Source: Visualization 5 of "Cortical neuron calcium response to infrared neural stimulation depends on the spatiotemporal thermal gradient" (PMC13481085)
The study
The authors heat single cultured rat cortical neurons (embryonic day 18, used 14 to 28 days in vitro) with a 1470 nm infrared laser focused to a 15 µm spot. They vary pulse duration (0.5, 5 or 50 ms) and power, model the heating, and measure intracellular calcium.

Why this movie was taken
It is a representative neuron for one pulse duration. From the file order it should be the 0.5 ms example, listed as 50.5 mW; no label in the frames confirms this, and that power is below the range tabulated for 0.5 ms pulses. Green is Calbryte-520, a dye that brightens when calcium rises, imaged by widefield microscopy at 37 °C. The magenta outline (1) is the measured region over the cell body; the plot below shows its intensity against time (min:s). Imaging was at 20 Hz for 3 min: one minute baseline, one minute of pulses at 1 Hz, one minute after. Scale bar 10 µm.

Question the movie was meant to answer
Does calcium in the targeted neuron change during or after the laser pulses, and if so with what time course?

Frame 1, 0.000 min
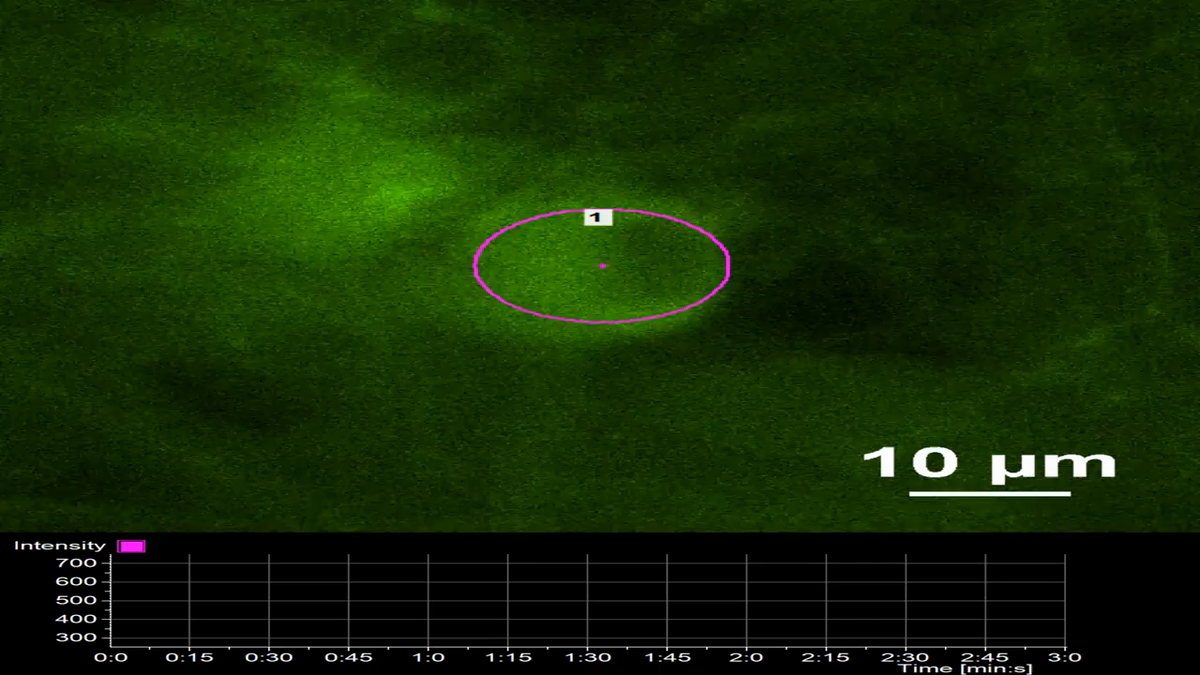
The targeted cell is a cortical neuron in a culture mature enough to have synapses and spontaneous firing. Neurons like this hold cytosolic calcium near 100 nM, against millimolar levels outside, using plasma-membrane pumps and exchangers, with the endoplasmic reticulum and mitochondria as stores. Spikes open voltage-gated calcium channels and synaptic input opens NMDA receptors; IP3 and ryanodine receptors can add calcium from the ER. Clearance then restores baseline, usually over seconds.

Water absorbs the 1470 nm light, so each pulse briefly heats the membrane and cytoplasm of a soma about as wide as the laser spot. Other work suggests heat can depolarise neurons through membrane capacitance, open heat-sensitive channels or release stored calcium. Repeating pulses at 1 Hz tests whether calcium follows each pulse, builds up or responds late. Warming can itself dim calcium dyes, so a small dip need not mean calcium fell.

The neuron now appears to be at rest, before any pulse: Calbryte-520 is dim and diffuse across its soma, with a darker patch on one side that may be the nucleus. A neighbouring structure is brighter, but dye loading or thickness could explain that as well as calcium. The trace is still empty, so one frame cannot establish quiescence.

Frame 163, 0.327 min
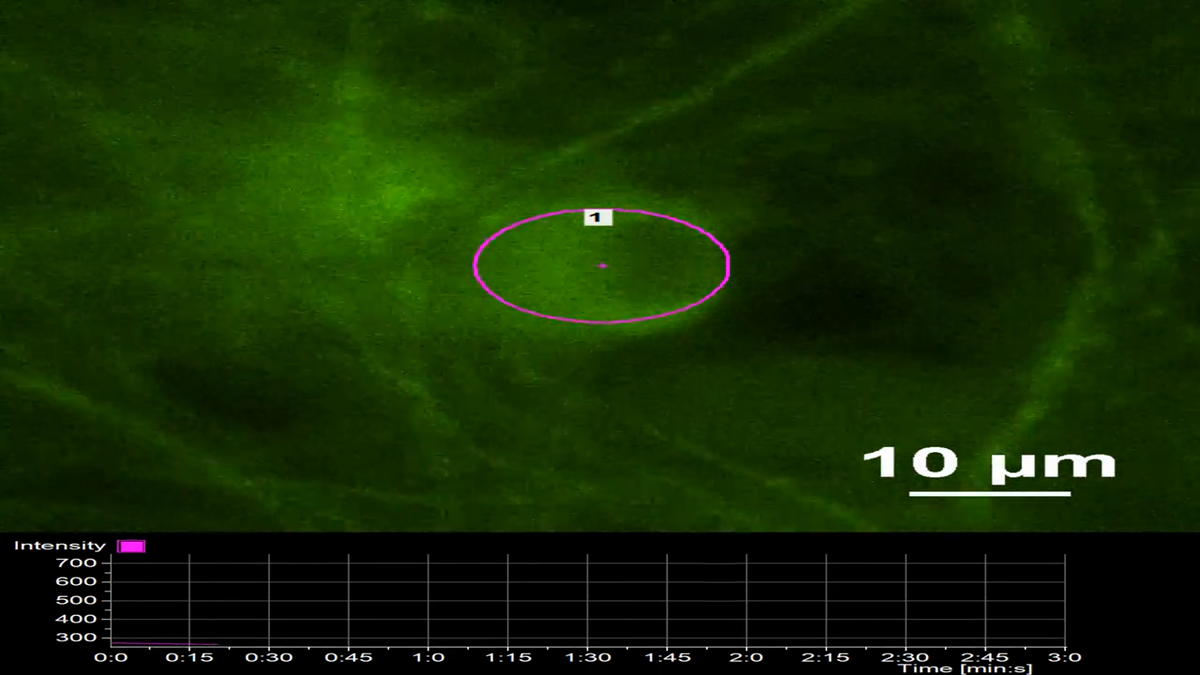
The targeted neuron is holding its resting calcium level: Calbryte-520 over the soma stays nearly flat for about 20 s, drifting slightly down from about 270. The trace has no sharp rise and slow decay of the kind a burst of spikes usually gives, so influx and leak are probably balanced by pumping and exchange. Slow bleaching could explain the drift. Single spikes might be too small to see here.

The surrounding network is not quiet. Thin processes running past the soma flash every few seconds, each time for no more than about a third of a second, and not always the same ones: some flashes show only part of the set. Separate axons or dendrites brightening in different combinations are probably carrying calcium transients from spontaneous firing, which a focus change would not imitate. The target's soma does not brighten with them, so any synaptic input it receives is too weak to make it fire visibly. Pulses are not due until 1:00, so this is the culture's own activity.

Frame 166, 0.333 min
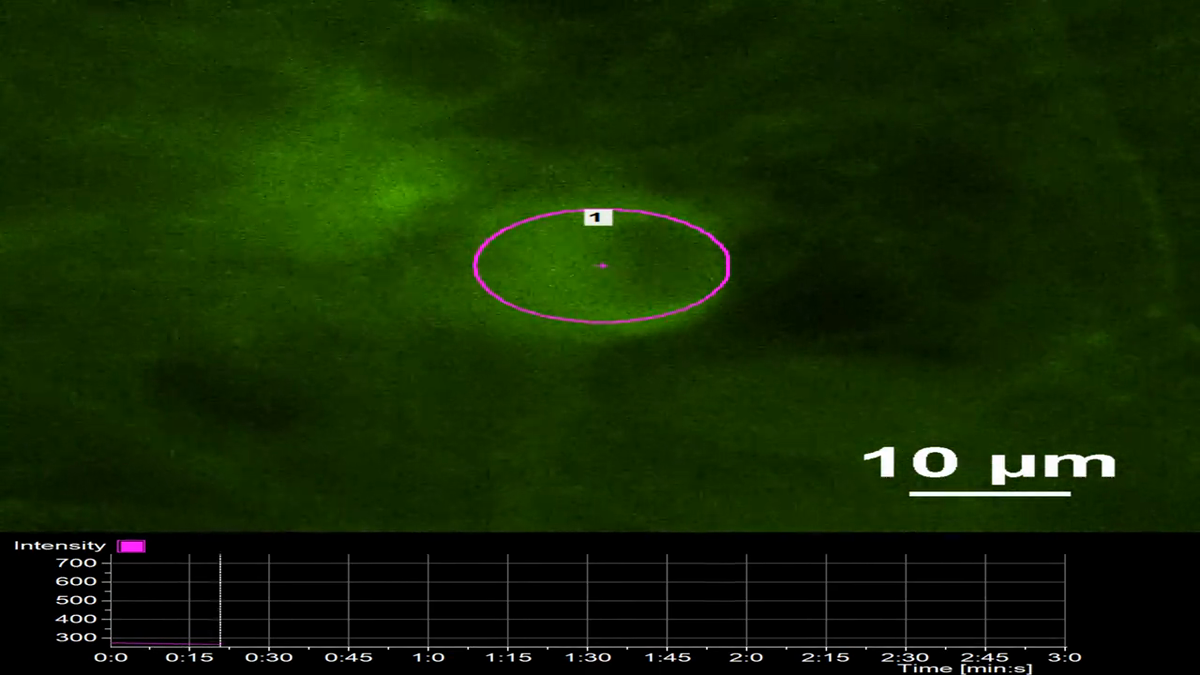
The targeted neuron is still at rest: Calbryte-520 in its soma is essentially unchanged, and the trace stays flat near 270 at about 0:20. Any calcium leaking in is presumably still matched by extrusion, with no sign of a burst.

The surrounding processes lose their glow all at once, within about a third of a second, while the bright neighbouring structure and the targeted soma stay much the same. They lit up just as briefly, so this is probably the end of a short, shared calcium transient in axons or dendrites of other neurons, which are thin enough to clear calcium quickly. The target took no visible part in that firing. No pulse is due for another 40 s.

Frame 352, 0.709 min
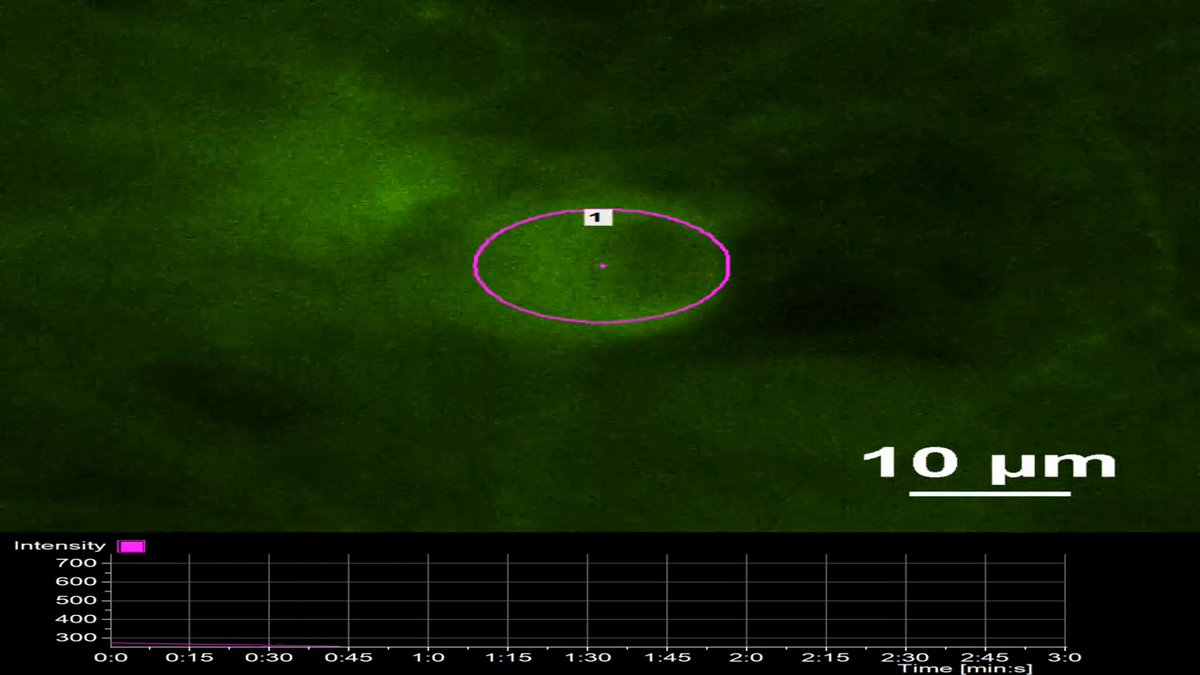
The targeted neuron is still at rest about 17 s before the first pulse is due. Its Calbryte-520 signal slides smoothly from about 270 at the start to a little above 255 by 0:43, with no step or transient. Resting calcium could be falling a little, but a slow, even loss of a few percent fits dye bleaching better. Any heating response should be judged against this sloping baseline.

Other neurons keep firing around it. Their fine processes flash together every two or three seconds, most strongly between about 0:29 and 0:39, and in different combinations. Near 0:21 a cell body lying beside the target flashes once along with the process it sends out, which ties such flashes to whole neurons firing. The target's soma shows no matching rise in any of these events. The culture is therefore spontaneously active while this one neuron stays below threshold for a visible response.

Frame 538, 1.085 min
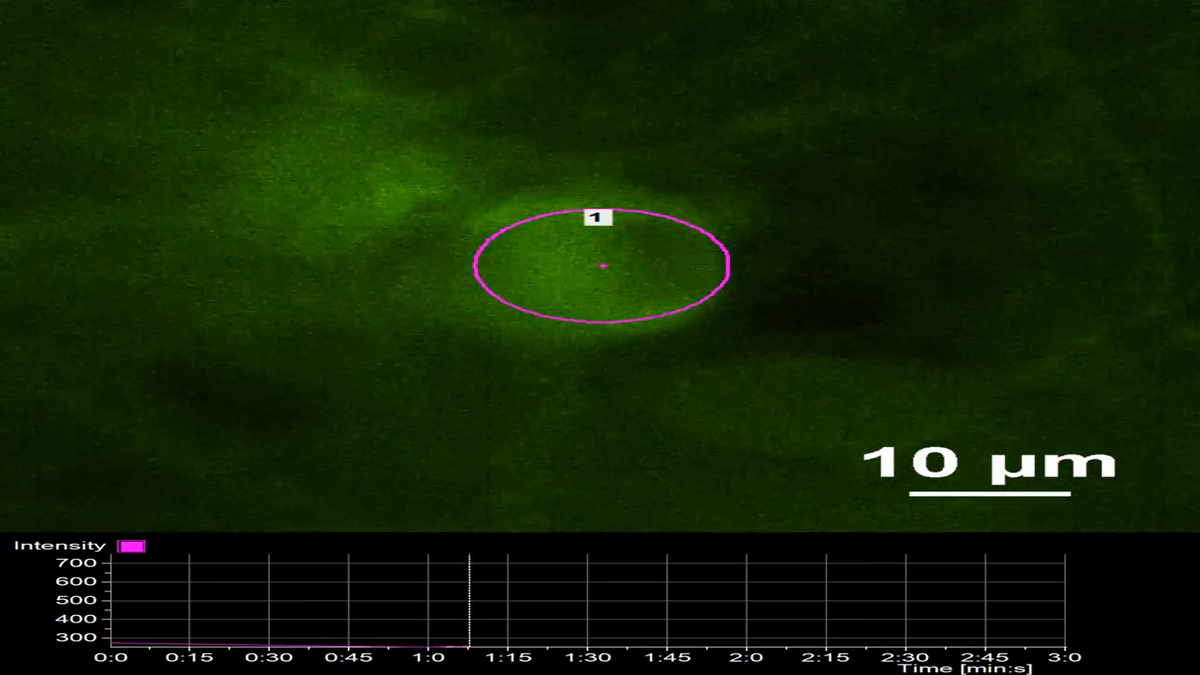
The targeted neuron stays silent through the end of the baseline, then begins a slow calcium rise about when pulses are due. Calbryte-520 over the soma keeps sliding until about 1:00, near 250. Within a couple of seconds of 1:00 the slide reverses, and by about 1:07 the middle of the soma is about a tenth brighter, while its rim gains much less. Bleaching and heat-induced dimming of the dye would both lower the signal, and the surrounding field does not brighten with it. Calcium is therefore probably rising in the cell body itself, by heat-opened entry or store release slightly outpacing clearance. There is no sharp transient locked to each pulse, so the heat is probably not driving bursts, though single spikes could be missed.

Other neurons continue as before: the cell body beside the target flashes again near 0:49, and fine processes flash on both sides of 1:00. The bright neighbour's body does not brighten, but at the very end a strip of it lying against the target begins to.

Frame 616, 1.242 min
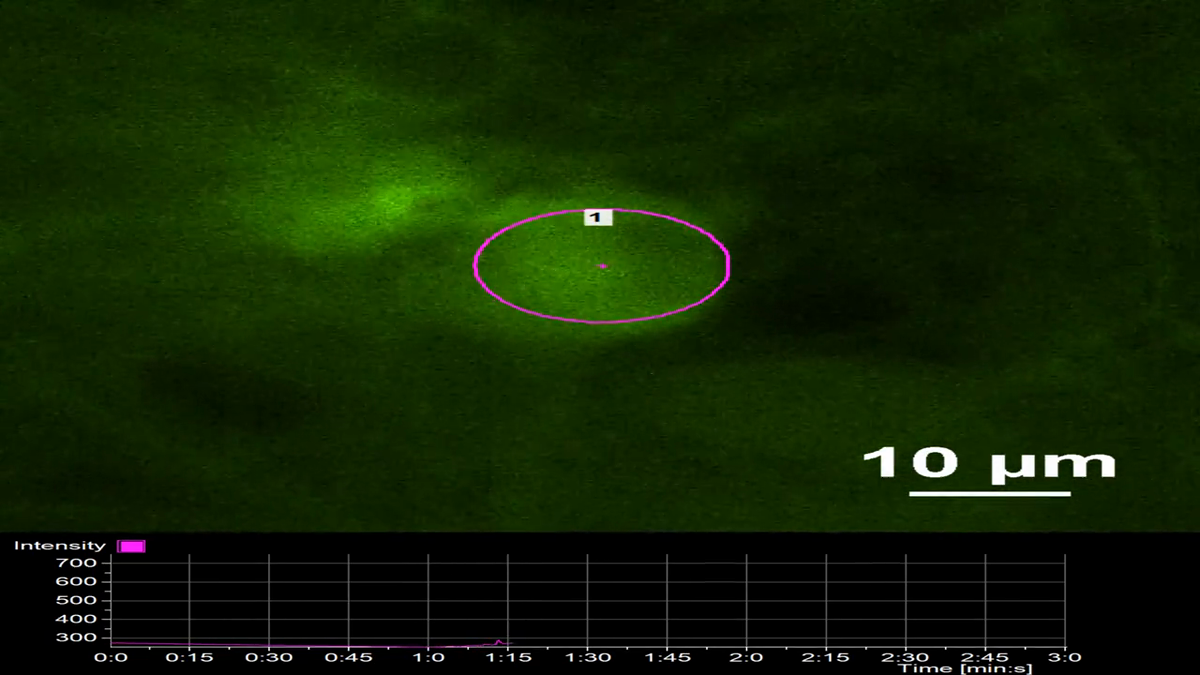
The targeted neuron now shows its first clear calcium transient, on top of the slow rise. Calbryte-520 in its soma climbs gently from about 250, jumps to nearly 290 near 1:13, then falls within a second or two to about 270. The jump is concentrated in the middle of the cell body: the rim gains little and none of the soma's own processes light up. Spikes would open calcium channels over the whole membrane, so local release from the ER, or calcium gathering in the nucleus, fits better, though weak firing is possible. One transient after about a dozen scheduled pulses means the soma does not give a visible response to each.

The bright neighbour changes first. The strip of it lying against the target brightens from about 1:06, its body follows over the next several seconds, brightening more than the target, and then partly dims. A rise that starts beside the heated cell and spreads inward looks like a calcium wave set off by heat or by something the target released. In spinal cord slices, infrared pulses trigger TRPV4-dependent calcium signals in astrocytes that travel as waves (PMC11437012), but this cell's identity is unknown. Fine processes of other neurons flash just after the target's jump, so they are weak evidence for a synaptic trigger.

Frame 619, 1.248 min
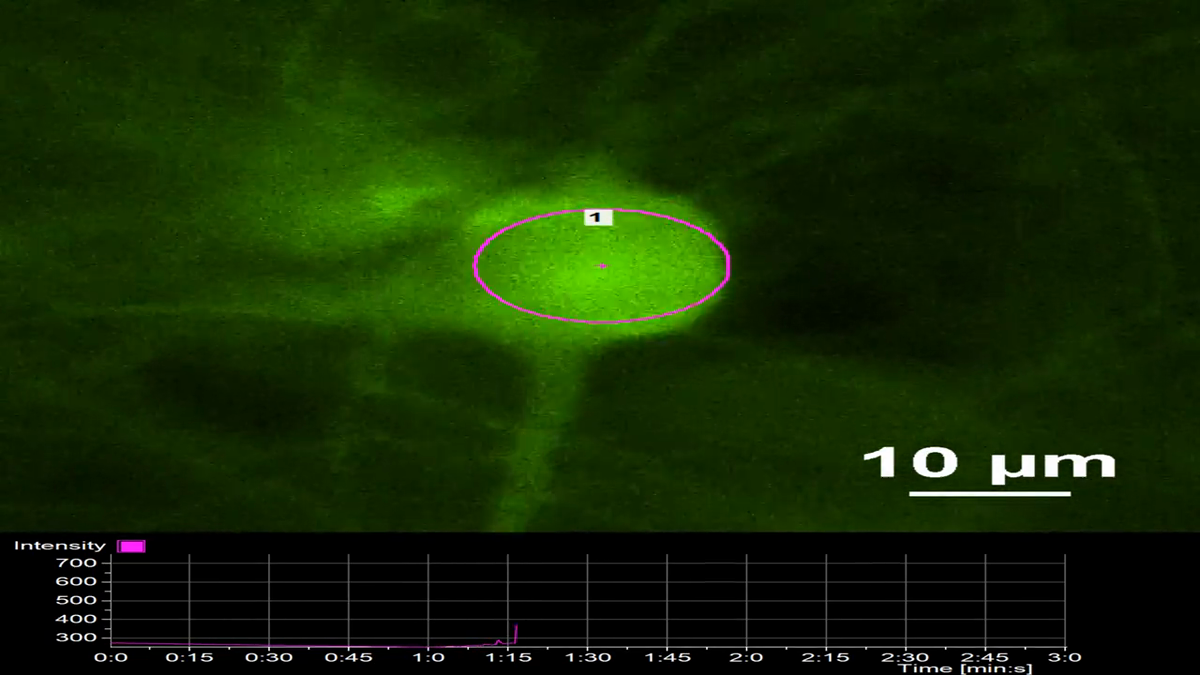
The targeted neuron now fires a much larger calcium transient, probably a burst of action potentials. Calbryte-520 in its soma leaps from about 270 to about 370 in a fraction of a second, near 1:16 on the plot. The whole cell body lights up to its rim, together with a thick process leaving the soma, probably a dendrite, and several thinner neurites radiating from it. Such a fast rise across compartments, reaching well beyond the 15 µm heated spot, fits spikes spreading through the cell and opening voltage-gated calcium channels. Store release confined to the heated soma fits less well, though ER calcium could add to it. A focus shift alone would hardly raise the soma this much.

The fine processes lit here converge on the target and differ from those that flashed earlier, so they are probably its own branches and not a sign of network firing. The bright neighbour hardly changes, which also argues against a shared burst. After about 16 scheduled pulses, this looks more like crossing a firing threshold than a response to every pulse. Heat may have brought the cell there, but spontaneous bursting remains possible.

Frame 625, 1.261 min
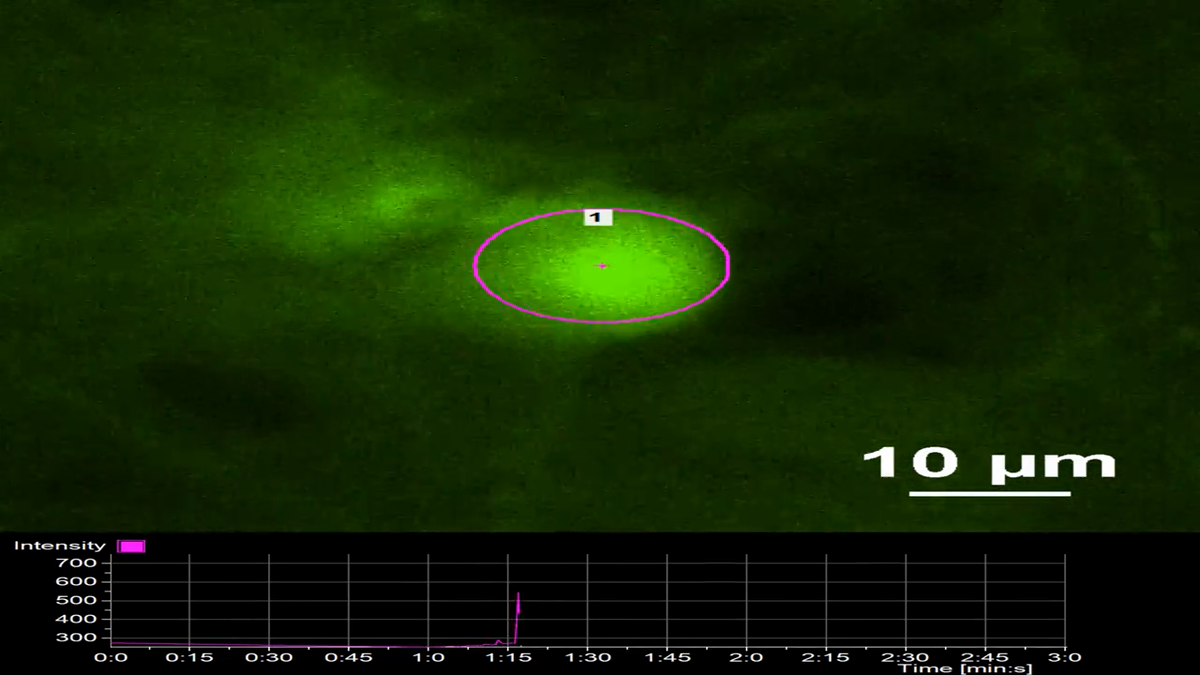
The targeted neuron passes the peak of its calcium transient and is already clearing it. Calbryte-520 in the soma climbs from about 370 to roughly 540, about twice its level just before the event, then drops to near 430, all within about a second around 1:17; the 370 in the last note was only part of the upstroke. The fast fall suggests that entry has stopped and that buffers, pumps and mitochondria are taking calcium up, as after a brief spike burst. Store release may have added to the rise, but a long-lasting release is not evident.

The thick process loses about half its rise within a third of a second while the soma is still brightening, and the thinner neurites go dark first. The soma's edge then dims before its core. Thin compartments clear faster because they have more membrane per volume, whereas calcium in the deep cytoplasm or nucleus lingers. The bright neighbour shows no matching surge, so this large event is mainly the target's own.

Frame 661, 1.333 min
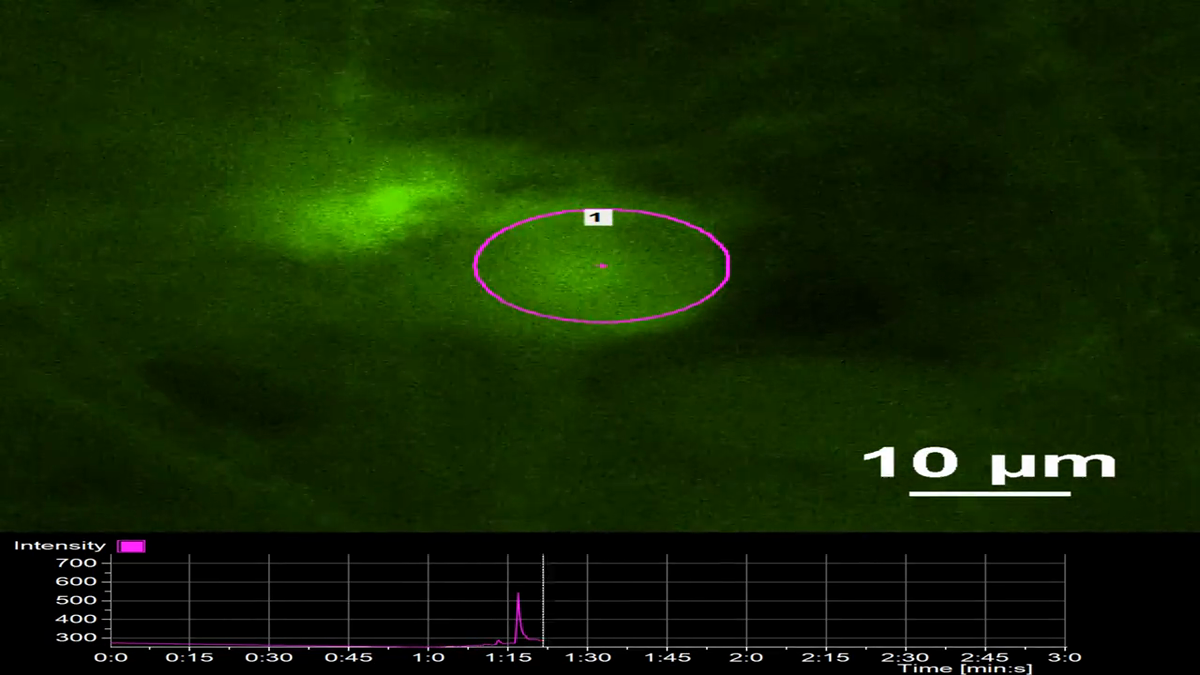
The targeted neuron clears most of its calcium load in two phases, fast and then slow. Calbryte-520 in the soma falls from about 430 to just above 300 within roughly two seconds, then flattens near 290 by 1:21 on the plot. The rim returns almost to its pre-burst level, while the core fades most of the way but stays brighter than it was. Buffers, mitochondria and ER pumps probably handle the fast phase together with extrusion. The residual, still above the roughly 270 before the burst and 250 before the pulses, suggests slow mitochondrial release or continued small entry. Pulses should still be arriving each second, yet none triggers another visible transient, perhaps because afterhyperpolarising potassium currents hold the cell below threshold.

The neighbour begins a second, larger rise about a second after the target's burst peaks, pauses for a couple of seconds, then starts climbing again. A response to glutamate or another messenger from the burst would suit that delay. Its first rise came before any burst, however, so the target's firing cannot be its only trigger, and its own heating may contribute.

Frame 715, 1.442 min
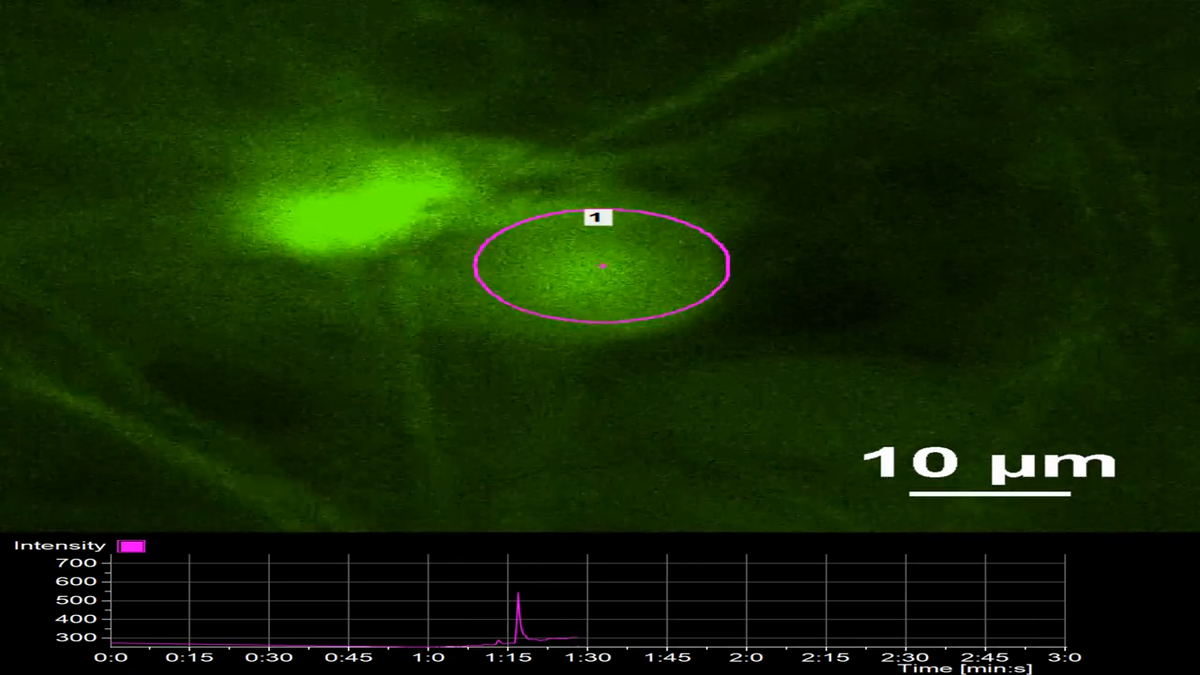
The neighbouring cell now takes up or releases much more calcium, in a slow, sustained way. Its Calbryte-520 signal spreads outward from a small bright core over about 3 s, then stays high until about 1:28. This is unlike the target's sub-second burst. Because its outline stays put while the brightness climbs steeply, focus drift is an unlikely explanation. IP3-driven ER release or TRPV4 entry in an astrocyte, triggered by glutamate or heat, could do this, as could prolonged entry into a neuron. The display is saturated, so smaller changes at the plateau would be hidden.

The targeted neuron does not fire another visible transient, but its signal creeps from about 290 to just above 300. A decaying tail from the burst would not rise, so small entry or store release may be outpacing clearance as pulses continue. The gain is again greatest in the middle of the soma and small at the rim, including the side facing the neighbour, so glow leaking from that cell is unlikely to explain it. Fine processes of other neurons flash at the end without a step in the soma, as they did before the pulses.

